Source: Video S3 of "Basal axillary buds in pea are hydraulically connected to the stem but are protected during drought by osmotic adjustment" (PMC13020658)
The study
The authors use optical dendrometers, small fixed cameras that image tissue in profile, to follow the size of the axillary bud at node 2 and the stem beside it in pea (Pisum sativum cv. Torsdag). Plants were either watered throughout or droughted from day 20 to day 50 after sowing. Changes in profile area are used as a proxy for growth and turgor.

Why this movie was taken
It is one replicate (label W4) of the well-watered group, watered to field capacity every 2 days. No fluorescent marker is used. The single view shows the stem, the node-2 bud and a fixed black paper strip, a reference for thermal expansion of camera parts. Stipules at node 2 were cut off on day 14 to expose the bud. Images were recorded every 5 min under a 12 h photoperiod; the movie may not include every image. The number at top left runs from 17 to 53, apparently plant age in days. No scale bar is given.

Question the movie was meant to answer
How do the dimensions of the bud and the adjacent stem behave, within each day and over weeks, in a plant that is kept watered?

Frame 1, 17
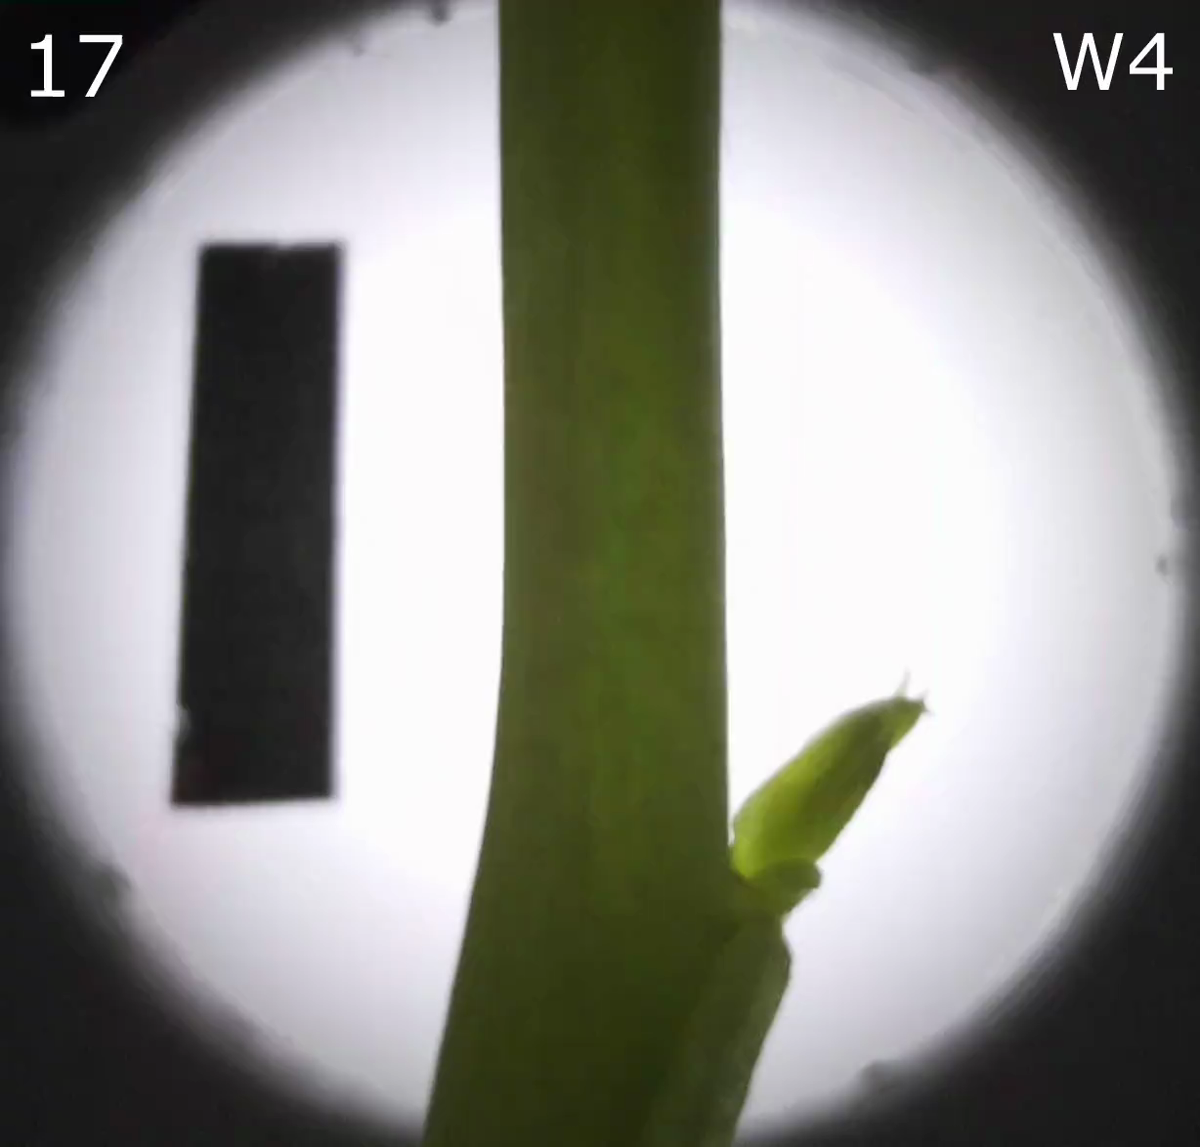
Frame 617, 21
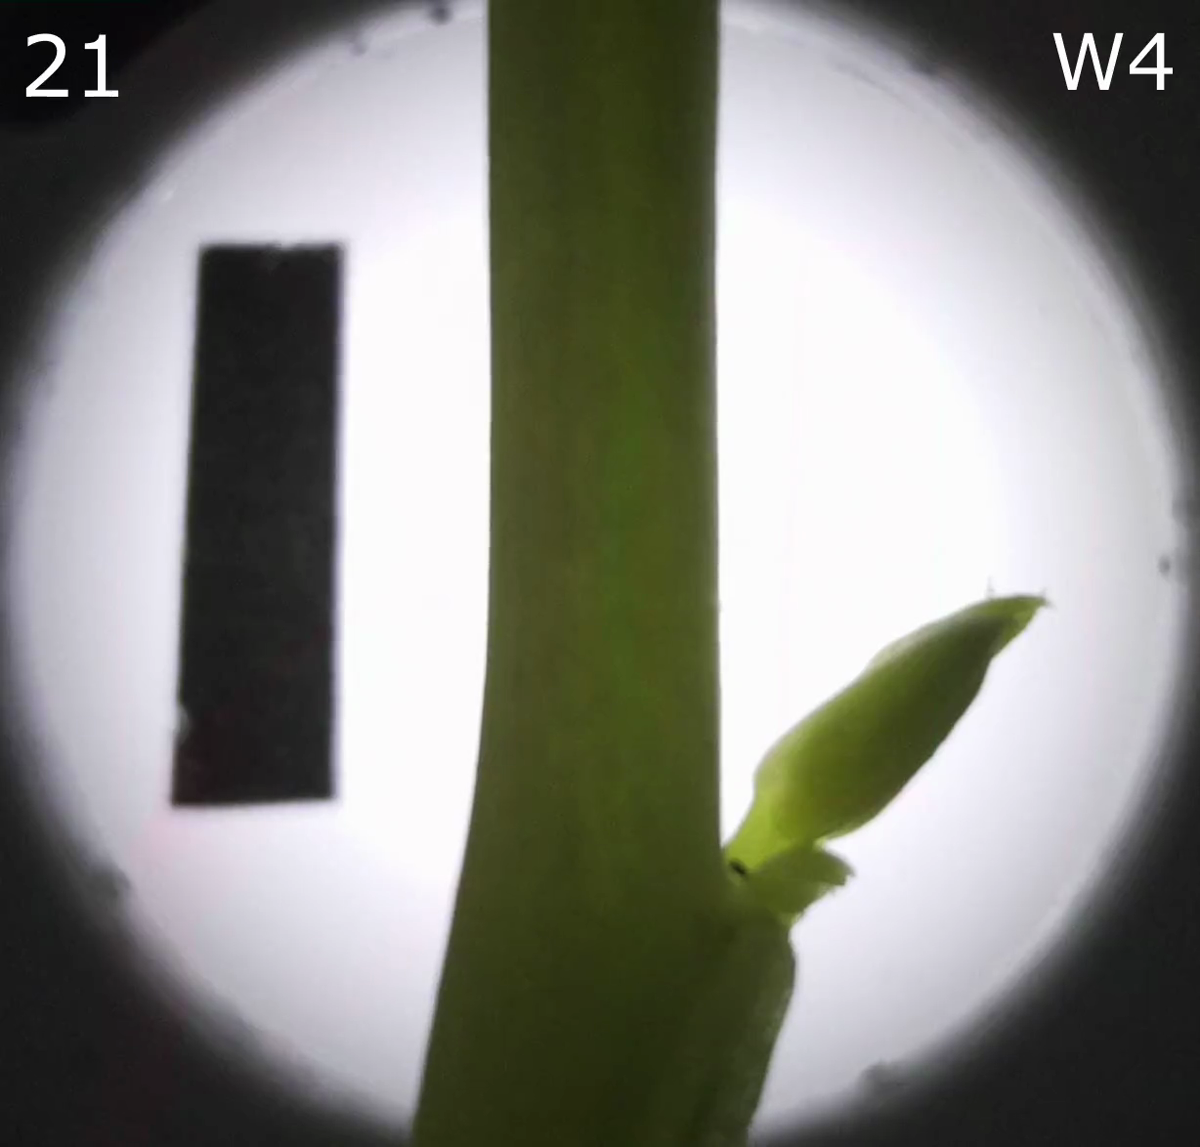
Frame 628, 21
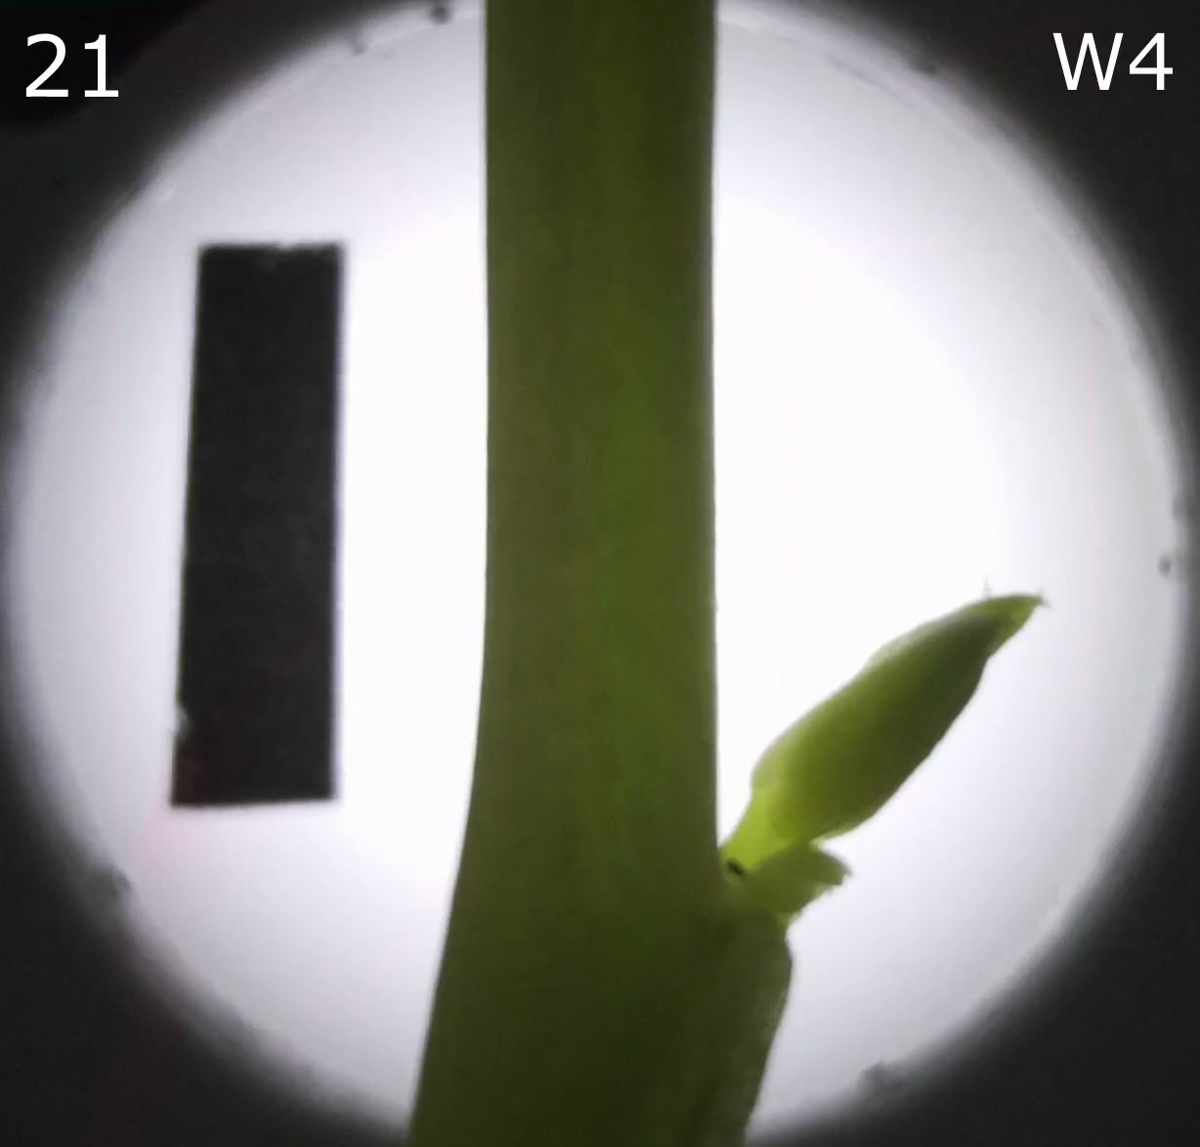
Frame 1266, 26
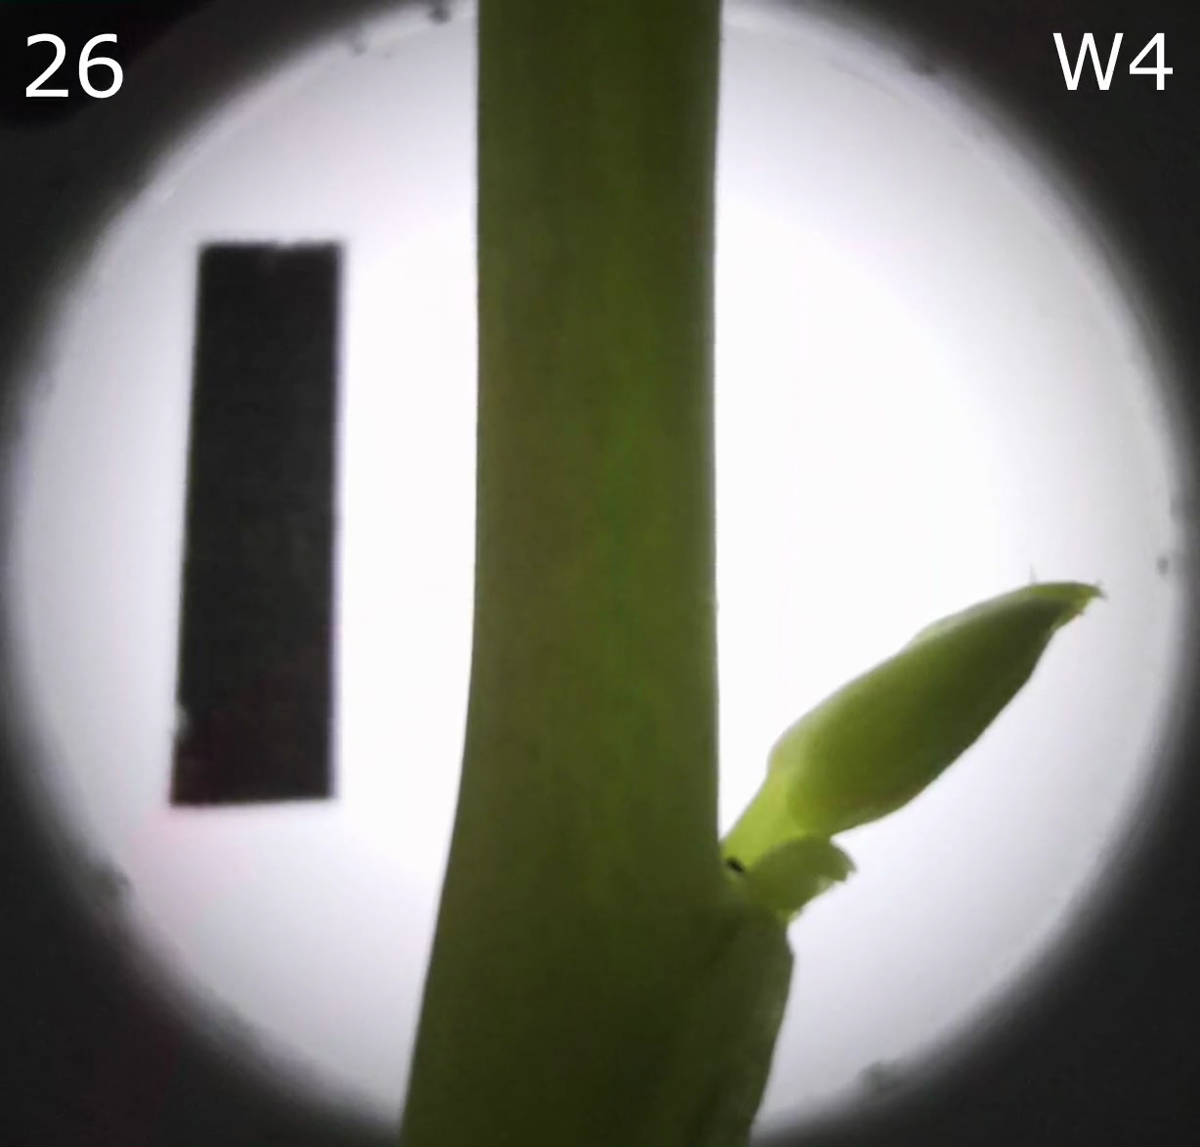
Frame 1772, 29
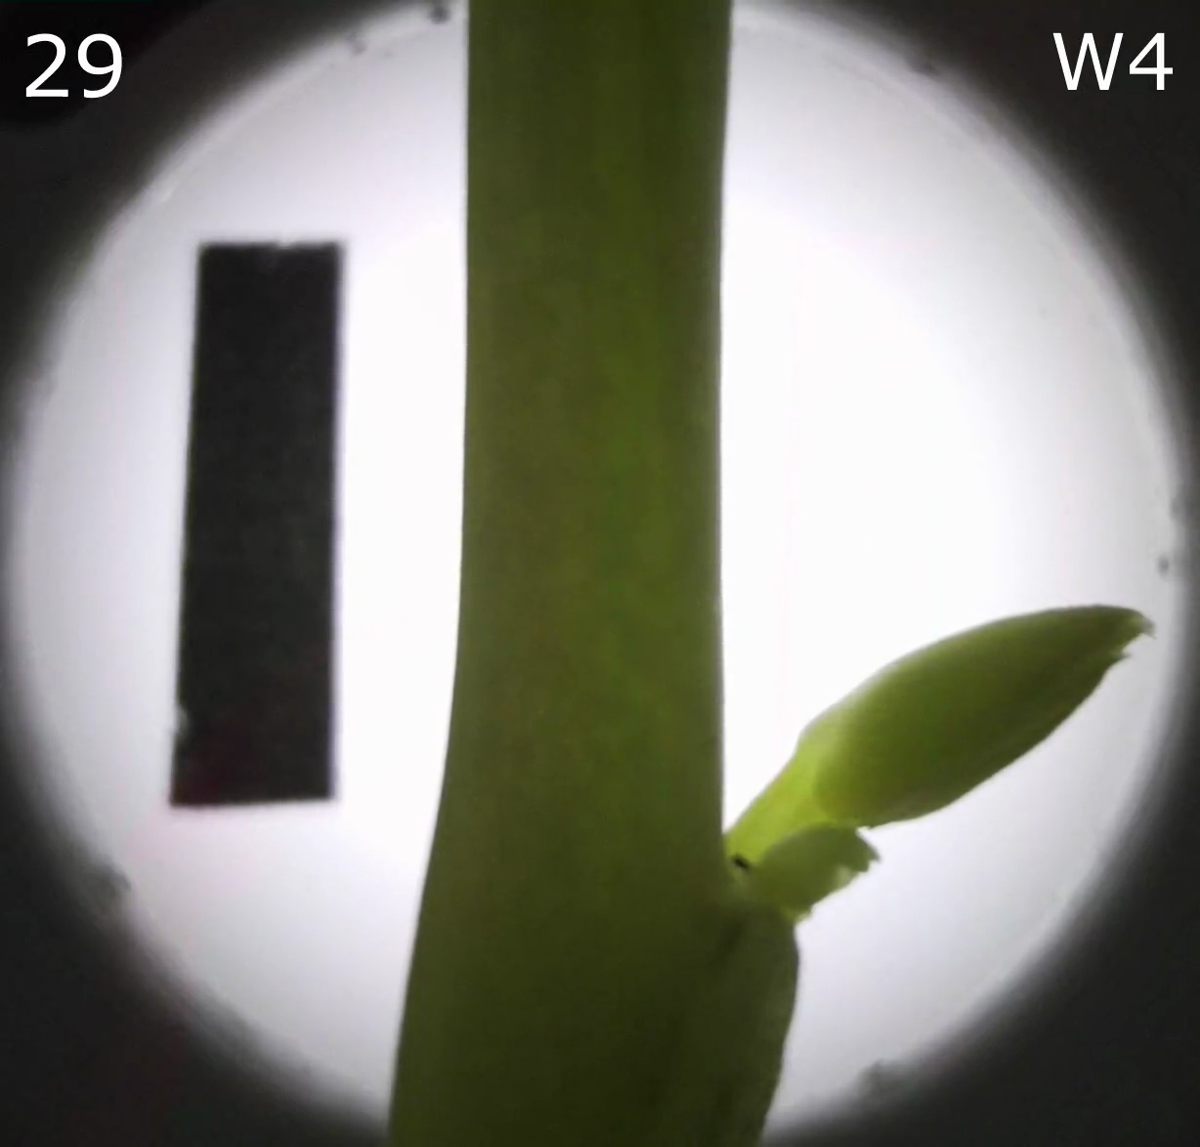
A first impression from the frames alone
The closed bud grows in discrete bursts that start around midday, near the stem's daily minimum width. Seen: the bud lengthens by about two-thirds from the afternoon of day 17 to day 19, pauses, gains about 9% in roughly ten hours from early afternoon of day 24, thickens sharply on day 29, and gains several percent in about six hours around midday on day 32. Most stem growth instead falls in the evening and night. Established: lasting enlargement needs turgor plus yielding walls. Inference: the bursts start when the shared water supply is least favourable, so they look gated by wall loosening, sugar or hormone release rather than by refilling. A watering at those times could also trigger them. The gaps between bursts shorten (about 7, 5 and 3 days), but four events in one plant cannot establish a trend.

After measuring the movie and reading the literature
Pea side buds grow in partly shared bursts
Resting pea side buds enlarged in short bursts, and on one day 5 of the 9 plotted plants did so together, including two that had not been watered for days, but the bursts did not reliably start at midday and their cause was not tested.

The first reader saw one watered pea bud grow in steps and proposed that they begin around midday, when the stem is thinnest, under a gate other than water refilling.

The steps are real in W4: about 39% and 22% (log units) on days 17 and 18, almost nothing for five days, 15% on day 24 and 16% on day 29, with two thresholds agreeing on the later pair. The fourth, on day 32, is no larger than its neighbours, so shortening intervals cannot be claimed. On days 24 and 29 growth begins about 12-13 h and peaks at 15-16 h, near the description.

That timing does not generalise. In six plants, 11 of 36 burst plant-days began at 10-14 h. The stem had a measurable daily dip on only 11 of 36, and on 5 of those the burst began within three hours of its minimum. Fastest growth was in the light on 35 of 36, but also on 29 of 40 quiet plant-days.

What the other movies add is coincidence. On day 24, W2, W3, W4, D1 and D5 enlarged and W1 did not. This is 5 of 6 measured plants, but I chose D1 and D5 after seeing their steps in Fig. 1; D2, D3 and D4 are flat there, giving 5 of 9 plotted. A shuffle test gives p 0.002-0.006 with windows chosen after looking. On day 29 all six measured plants grew. Daily gains correlate across the six plants, yet the correlation between watered and droughted groups is weak and mostly not significant. Because D1 and D5 had no water after day 20, watering did not start their day-24 bursts. It may have started the late-afternoon bursts of W1-W3 on days 27 and 31, which D1 and D5 lacked.

The cause is untested. A bright or warm day is my preferred guess; handling, stipule removal (first burst) and chance coincidence of independent buds remain open. No logs, sugars, hormones, wall properties or within-day bud turgor are available; Fig. 4 offers only predawn values on other plants. The proposed gate is therefore conjecture.

The paper already plots the bursts in Fig. 1b and calls them sporadic; Figs 2-4 do not resolve their timing, and Figs S1-S5 could not be viewed. Its data are the nearest known result. PMC10231355 follows the same bud under imposed triggers. What is left as new is modest: a partly shared calendar of bursts, from a limited literature search. Glasshouse logs with all ten plants would test it.

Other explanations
1. Watering. Sole trigger, about 10%; contributor in watered plants, about 30%. For: on days 27 and 31, W1-W3 (3 of 3) start at about 16-18 h, while D1 and D5 (0 of 2) do not gain. Against: D1 and D5 on day 24; W4's burst days (17, 24, 29) are of both parities. No log.
2. Handling (weekly rotation, camera work, sampling visits), about 20%. For: reaches both cohorts; days 17 and 24 are 7 days apart. Against: day 29 does not fit, and no burst common to both cohorts on day 31. No log.
3. Stipule removal on day 14 for the first burst only, about 50%. The authors report up to 20% growth in 18 h after excision. For: movie day 17 matches about 15 on the Fig. 1 axis; W1-W4 all grew and D3 rose about 20% in Fig. 1b. Against: 39% in W4; D1 and D5 did not grow.
4. Independent bud cycling plus chance coincidence, about 25%. For: D2, D3 and D4 flat on days 24 and 29, W1 silent on day 24, W2 alone on day 20, D5 alone on day 22, W2 and D5 on day 23; weak cross-cohort correlation. Against: the day-24 coincidence and six-plant correlation.
5. Artefact of segmentation, about 2% for the large steps. Against: two thresholds and the authors' own curves agree. Small droughted buds are threshold-sensitive: D5 day 24 13.7 or 6.6; D5 day 22 4.8 or 7.6; D1 day 28 3.8 or 9.0, with an apparent reversal in D1 near day 28.9.

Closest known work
Nearest: PMC13020658 (source, opened). The same bursts are plotted and called sporadic. Left as new: the count of plants bursting on the same day, and the finding that midday onset does not hold generally; both can be derived from its data.
PMC10231355 (opened in passages): Torsdag pea node-2 buds, hourly time-lapse, growth after decapitation, cytokinin or sucrose. Same bud and candidate signals; differs in using imposed triggers.
PMC6813921 (opened in passages): review; higher light intensity promotes bud outgrowth, in rose through cytokinin. A plausible cue only; no synchronous bursts in the passages read.
PMC5335751 (opened in passages): time-of-day transcript changes in pea axillary buds; no bud size series in the passages read.
PMC5444464 (abstract only, not opened): Arabidopsis bud growth responds to red:far-red ratio within 6 h.
Pea bud growth-dormancy cycles are a lead from memory; one search did not return such a paper.

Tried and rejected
Midday onset as a general rule: 11 of 36 plant-days. Link to the stem's daily minimum: testable on only 11 of 36, held on 5; W1 and W3 show no clear daily dip by my measure. Light-phase bias as burst-specific: weakened by quiet days (29 of 40). Stem contraction as a marker of bright days: no match, noisy, negative in several plants. Shortening intervals: no. Watering as single cause: no. First synchrony estimate (0.52) replaced because its threshold fragmented D5. My first version of this report gave 5 of 6 on day 24 without stating that D1 and D5 had been chosen after seeing Fig. 1; the 5 of 9 count corrects that. First segmentation run gave no data. Late D1 stem jumps and brief W2/W3 stem dips are segmentation failures. Days 17-18 were left out of synchrony tests because of stipule removal.

